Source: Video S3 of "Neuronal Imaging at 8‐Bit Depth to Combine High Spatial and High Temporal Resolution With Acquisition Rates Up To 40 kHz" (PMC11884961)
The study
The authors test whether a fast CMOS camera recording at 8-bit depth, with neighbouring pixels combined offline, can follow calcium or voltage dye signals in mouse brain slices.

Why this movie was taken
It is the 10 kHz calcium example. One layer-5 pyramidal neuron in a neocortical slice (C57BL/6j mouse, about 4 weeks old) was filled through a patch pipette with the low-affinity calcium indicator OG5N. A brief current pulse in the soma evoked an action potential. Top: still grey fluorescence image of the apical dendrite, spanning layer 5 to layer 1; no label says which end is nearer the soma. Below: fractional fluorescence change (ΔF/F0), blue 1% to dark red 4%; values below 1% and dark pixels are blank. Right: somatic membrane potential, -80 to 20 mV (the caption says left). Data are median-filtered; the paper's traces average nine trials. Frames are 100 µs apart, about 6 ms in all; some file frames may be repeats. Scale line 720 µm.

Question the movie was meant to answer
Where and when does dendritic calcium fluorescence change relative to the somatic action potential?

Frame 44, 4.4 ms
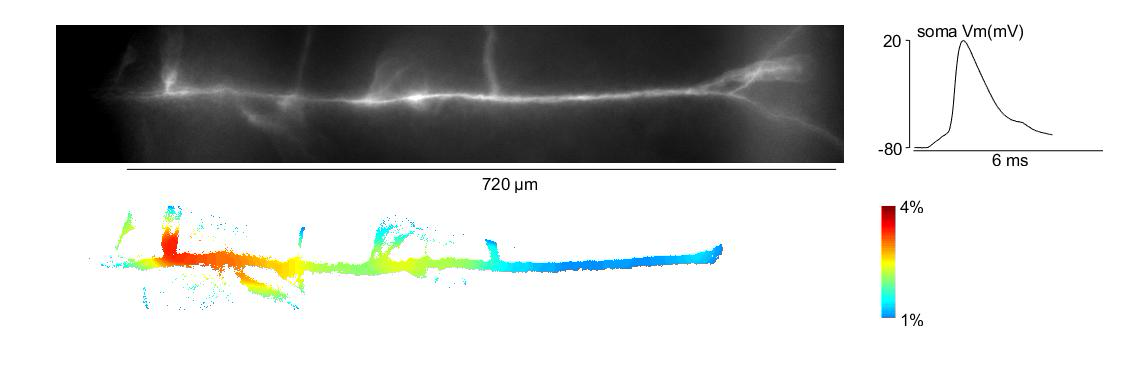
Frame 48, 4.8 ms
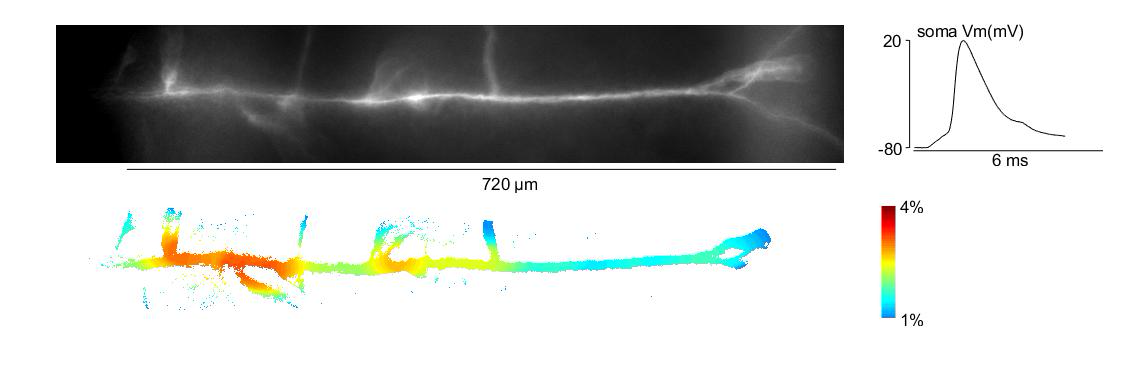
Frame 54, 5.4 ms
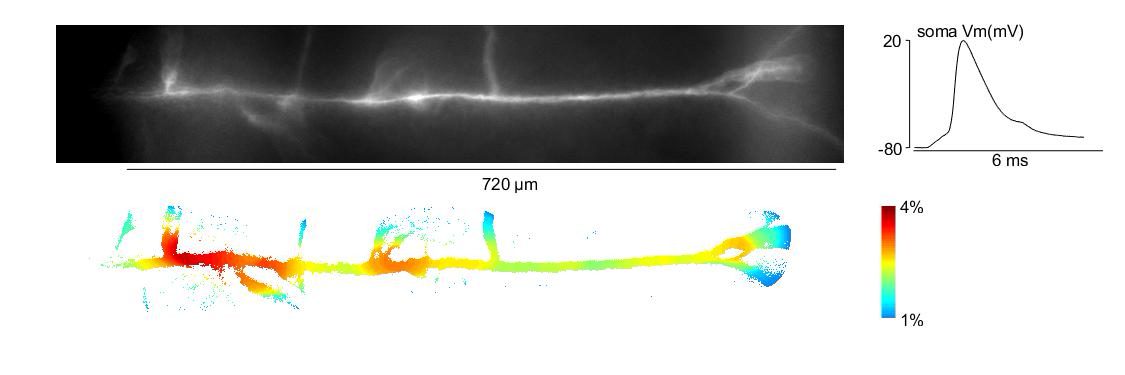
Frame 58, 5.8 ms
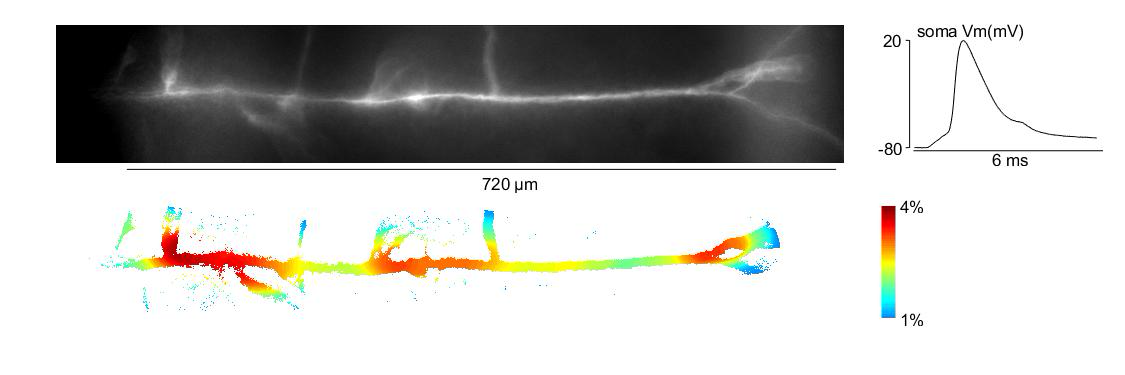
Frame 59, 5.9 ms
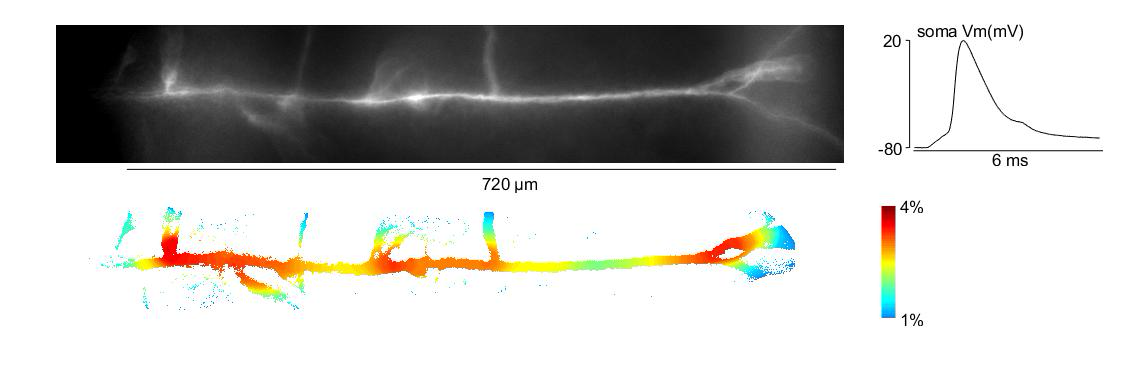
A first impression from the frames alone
Late calcium hotspot at the tuft split overtakes the trunk leading to it after a single somatic spike. Seen: ΔF/F0 at the split is just above 1% at 4.4 ms, leads the adjoining distal trunk from about 4.9 ms (the lead narrows near 5.4 ms), and reaches about 3.6% at 6.0 ms while the lowest distal trunk stays near 2%. The soma is then near -71 mV. Known: a passively attenuating back-propagating spike should give a signal that falls with distance, and models place dense calcium channels near this zone. Inference: locally dense or longer-open channels, or a small local regenerative calcium component, could act here even for one spike. The background treats the movie as a camera demonstration and does not mention this hotspot. Background dilution explains it poorly, because the distal trunk is not dim in the still image.

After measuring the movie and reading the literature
Late calcium rise where the dendrite splits
In one cortical neuron, averaged over nine single impulses, calcium-dye signal where the main dendrite divides into its top branches ends up higher than in the stretch of trunk just below it; why, and whether other cells do this, is not tested.

What cannot be tested comes first. This is one cell and one averaged movie. There are no single trials, no voltage from the tuft split, no channel block and no frames after 6 ms, so neither the cause nor how common this is can be settled.

What is seen is clear in direction. A spike that simply faded on its way up the apical dendrite should leave less calcium signal further out. Here the last stretch of trunk at the split rises from 1.2% at frame 44 to 3.64% at frame 60, while trunk about 100 µm nearer the soma ends near 2.1%. The split is higher in 17 of 17 frames, and in 35 of 35 placements of the two windows, though the late gap ranges from 0.13 to 1.21 points. The gap widens after frame 57 beyond the earlier trend in 3 of 3 frames, and by more than in any of 153 overlapping proximal comparisons. About a third or less of the late gap arises because the trunk signal itself drops.

Several measurements narrow the claim. The last trunk stretch does not come from behind: it reaches 1% together with the trunk. Only the branch base overtakes. With the paper's own boxes, the box before the split dips below the trunk box at frames 46 and 57. Six of seven boxes read lower in the movie than in Figure 4A, and their overall ranking differs; only the distal order matches. I therefore trust the direction, not the size.

The paper plots this. Figure 4A ends with the tuft and pre-split traces above the distal trunk, and Figure 4B frame 6 shows the red patch. The text discusses timing and speed and does not comment on it. Those traces come from the same recording, so they are not a repeat.

The likeliest account is more calcium entry per volume at the split. Rough background correction enlarges the difference. Thinner daughter branches could do it: the profile broadens where the first branch leaves, and two lower maxima also lie at side branches. Yet the rise begins in trunk still 7-8 px wide. Dense channels fit published mouse and rat models. A regenerative event has least support: no somatic rebound, and earlier work needed firing above 50 Hz for reliable distal signals, with slower dyes. Drift or odd trials remain possible.

I rate it an ordinary, partly published example of uneven calcium entry in a zone long modelled as calcium-rich.

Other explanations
1) Geometry as the main factor (surface-to-volume, overlapping branches), about 35%. For: profile width goes from 6-8 px in the trunk to 10-14 px at x 640-660, where the paper draws the first tuft branch; other maxima at side branches. Against: the rise starts at x 610-630, still 7-8 px wide, reading 2.5-3.0%; the side branch near x 490 gives no clear peak; brightness did not predict signal along the trunk. Untested: true diameters. 
2) Denser or longer-open calcium channels without regeneration, about 25%. For: published models. Against: no blocker or voltage data. Untested. 
3) Small local regenerative calcium component, about 5%. For: late continued rise. Against: no later rebound in the somatic trace; fitted currents at both distal sites peak and fall inside 6 ms; ex vivo, distal signals were reliable only above 50 Hz somatic firing, with slower indicators. The fits assume a plateau these traces have not reached. 
4) Background dilution of the trunk, about 10%. Against: low background beside the trunk and correction enlarges the excess. Limit: display scaling of the still image is unknown. 
5) Bleaching-correction drift, correlated noise or odd trials, about 25%. For: correction uses an unstimulated trial and no trial spread is given; gap varies over time; trunk drops late; movie and trace sizes disagree. Against: noise tests; but the paper's traces come from the same recording and are not an independent repeat.

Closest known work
Nearest opened: PMC4358988, mouse V1 L5; model raises calcium conductance 100-fold in a 200 µm zone around the main bifurcation. Same cell class and place; no optical calcium map after one spike. 
PMC3145650 (opened): rat L5b models with an apical calcium hot zone including the main bifurcation. 
PMC6974354 (opened): L5 nexus imaged ex vivo; distal signals reliable only above 50 Hz somatic firing; slow GCaMP. 
PMC12929537 (opened): human L2/3; non-monotonic calcium profile after back-propagating spikes, peak 50-100 µm from soma, not correlated with branch number. 
PMC10899506 (opened): mouse L5 calcium currents about 100 µm from the soma. 
PMC4481152 (opened): review citing Yuste 1994 and Schiller 1995. I recall Yuste 1994 as an apical band of high calcium; unread, only a lead. PMC24482 could not be opened. 
Left as new: only a 10 kHz single-spike view of the uneven distal profile in one mouse L5 cell, and that is already plotted in Figure 4.

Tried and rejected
Background dilution: correction enlarges the excess under three gammas. Repeated frames: none from 16 on. Plain distance attenuation: three maxima. Long-range correlated noise: correlation fades by about 50 px. A simple thickness account by brightness: inconsistent, image too coarse to settle. The earlier '7 SD' figure used a residual fit that included the last frames; replaced by extrapolation from frames 48-56 and comparison with other window pairs. Video S4: no test. First residual script failed and was rerun. Nine searches returned no single-spike optical map of this in L5.

